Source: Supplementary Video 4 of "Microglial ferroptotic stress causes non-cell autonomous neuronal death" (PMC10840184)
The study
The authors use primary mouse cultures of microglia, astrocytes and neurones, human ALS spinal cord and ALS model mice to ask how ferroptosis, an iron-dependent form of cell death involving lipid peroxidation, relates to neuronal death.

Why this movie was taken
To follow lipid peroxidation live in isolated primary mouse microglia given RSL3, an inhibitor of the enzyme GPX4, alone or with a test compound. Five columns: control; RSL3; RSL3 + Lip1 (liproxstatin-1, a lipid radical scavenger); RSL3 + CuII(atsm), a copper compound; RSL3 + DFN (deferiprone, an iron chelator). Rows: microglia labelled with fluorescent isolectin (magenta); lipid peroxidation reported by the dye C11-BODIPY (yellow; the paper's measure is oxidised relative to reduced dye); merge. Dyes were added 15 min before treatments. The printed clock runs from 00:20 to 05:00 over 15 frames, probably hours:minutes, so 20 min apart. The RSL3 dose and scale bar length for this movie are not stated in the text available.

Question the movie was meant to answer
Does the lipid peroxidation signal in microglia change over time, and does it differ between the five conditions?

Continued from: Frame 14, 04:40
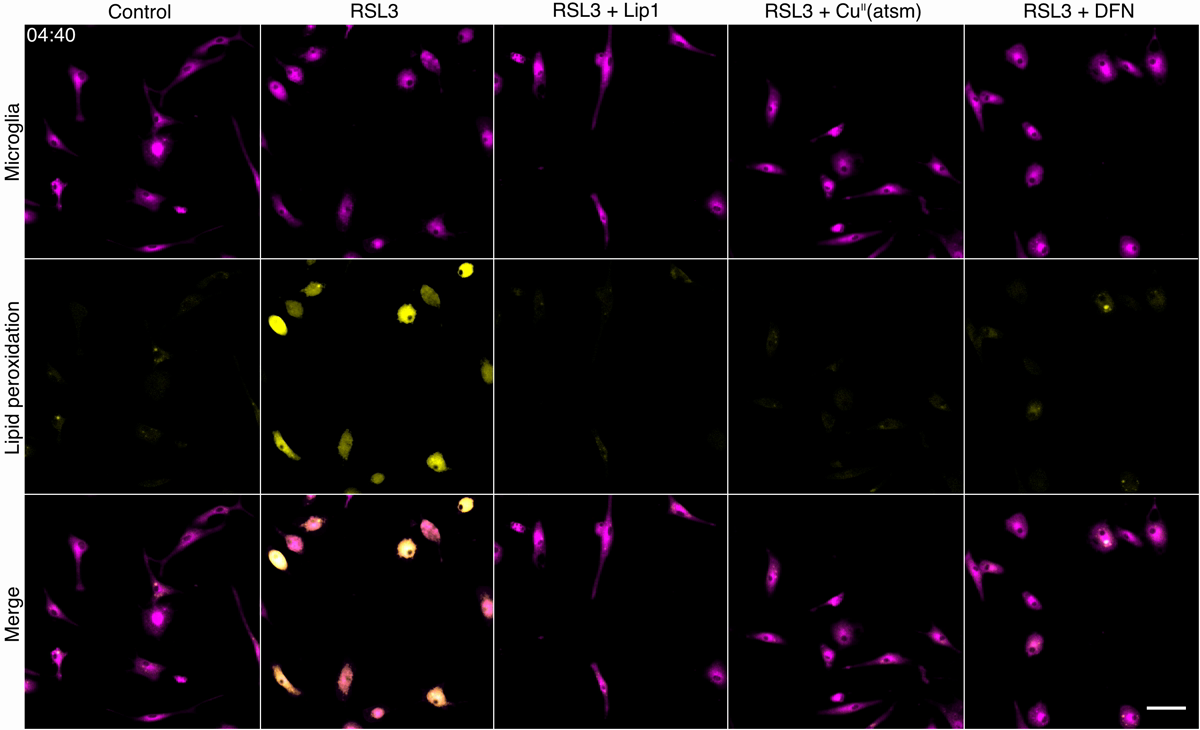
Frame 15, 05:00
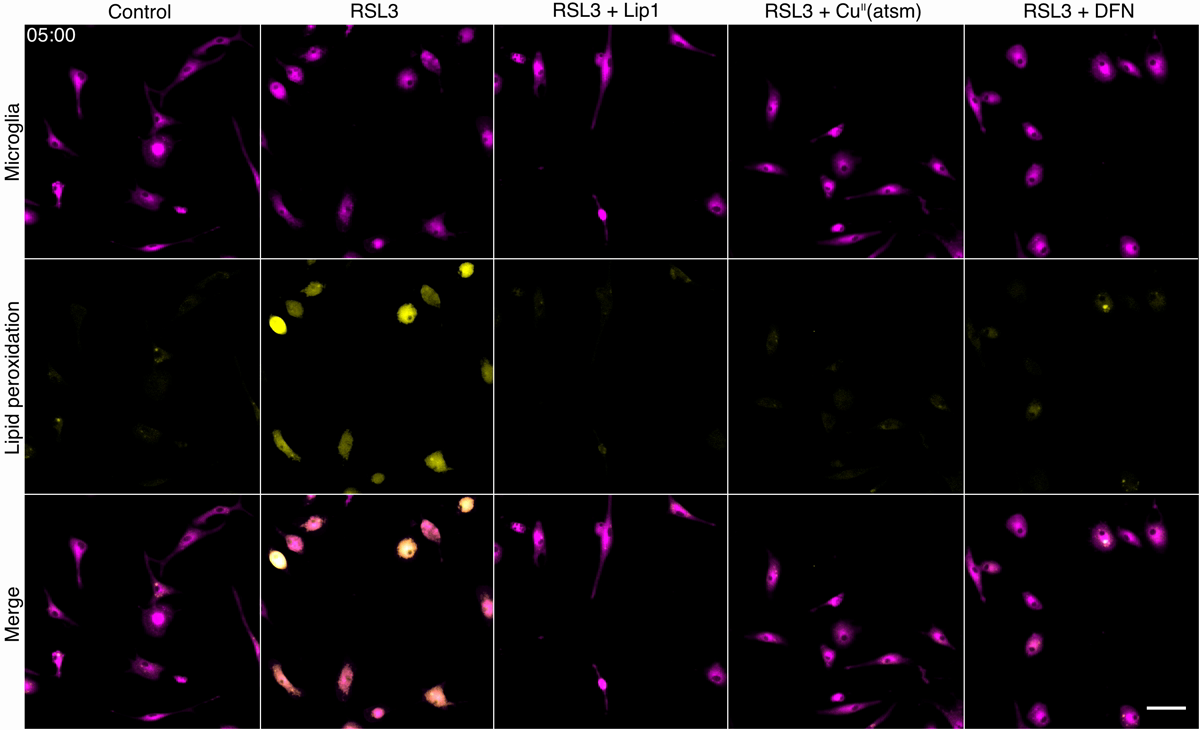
Membrane failure reaches another RSL3 microglial cell and probably a second. Over 20 minutes the elongated cell loses about a third of its C11-BODIPY signal and swells at both ends into faint isolectin-labelled balloons. The star-shaped cell, now a body with one tail, loses about a quarter and broadens without a clear balloon. Both turn mottled and lose their dark nuclear gap in the oxidation signal. Isolectin still shows a faint nuclear gap in both, so the nucleus has probably not gone; oxidised label may instead be redistributing over or into it as internal membranes fail. The corner cell now fades slightly and takes on a scalloped edge, like its scalloped neighbour, which also dims. Only the flat neighbour stays at full intensity as a smooth oval. The balloons formed earlier persist around dim bodies, so complete rupture is still not seen.

A liproxstatin-1 spindle cell rounds abruptly around thin processes without an oxidation surge, another of the scattered collapses also seen in control. The control and rescue arms end near baseline, except for two deferiprone cells with a modest perinuclear glow. In these fields, runaway peroxidation needs RSL3 and is prevented by radical trapping, iron chelation or CuII(atsm).

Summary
Microglial membranes contain oxidisable phospholipids, and GPX4 normally reduces their hydroperoxides before iron can turn them into chain-propagating radicals. With GPX4 inhibited by RSL3, the microglia show a lag, then runaway oxidation. At 00:20 all arms give a low C11-BODIPY signal. One RSL3 cell surges at 01:00–01:20, several others start rising by 01:20, and nearly every cell in that arm has risen by 02:00. The arm peaks around 03:40–04:00, while processes withdraw and bodies become compact, clearly from 03:20. The first cell fades by 02:00, an upper-border cell from 03:20 and others from 03:40 to 05:00, turning mottled and often losing the dark nuclear gap. From 04:20 several fading cells grow faint isolectin-labelled balloons, strong evidence that their membranes are failing, although complete rupture and death are not shown. Control, liproxstatin-1 and CuII(atsm) cells stay low, as do most deferiprone cells. One control and several liproxstatin-1 and CuII(atsm) cells collapse without an oxidation surge or balloon, probably background death or a shared stress.

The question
Yes: microglial lipid peroxidation changes over time and differs between conditions. The movie answers this clearly in direction and partly in magnitude. RSL3 cells are not clearly distinct at 00:20, diverge in one cell at 01:00 and separate as a population by 02:00, at about five times control. The mean over labelled cells reaches about twenty times control at 04:00, an underestimate where the display saturates, and remains about thirteen times at 05:00 despite fading. All three rescue arms stay near control as fields, implicating lipid radicals and iron; the copper compound's mechanism is not resolved. The signal is probably a ratio to reduced dye, as in the study's mixed-glia movie, but this is not stated. Each arm is one small field, and rescue compounds were not tested alone, so the three rescues cannot be ranked.

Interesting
First, touching RSL3 microglia ignite hours apart: one surges by 01:20, while its flat neighbour reaches the display ceiling only around 04:00–04:20. Cells cut by the lower and left borders never clearly ignite. Individual iron, lipid or antioxidant reserve may set the timing better than contact. I am fairly sure of the asynchrony, unsure of its cause; labile iron or glutathione imaged beforehand could be tested as predictors.

Second, several RSL3 cells balloon as their oxidation signal falls, and no cell elsewhere does. Ferroptotic mouse macrophages balloon before rupture (PMC10987646). I am sure of the balloons and their timing; that membrane failure causes the fall, through lost oxidised dye or entering reduced dye, is only probable. A membrane-impermeant DNA dye and the separate dye channels would test it. Late endpoints could underestimate peroxidation.

Third, some control and rescue-arm cells keep bright spots beside the nucleus to 05:00 without cell-wide oxidation, while two deferiprone cells gain a modest perinuclear glow after 03:00. Lysosomes or lipid droplets may confine oxidised lipid, or merely concentrate dye, and the glow could mean chelation delays peroxidation rather than abolishing it. I am sure the spots persist, unsure of their identity or of what the glow means; organelle markers and longer imaging would decide.

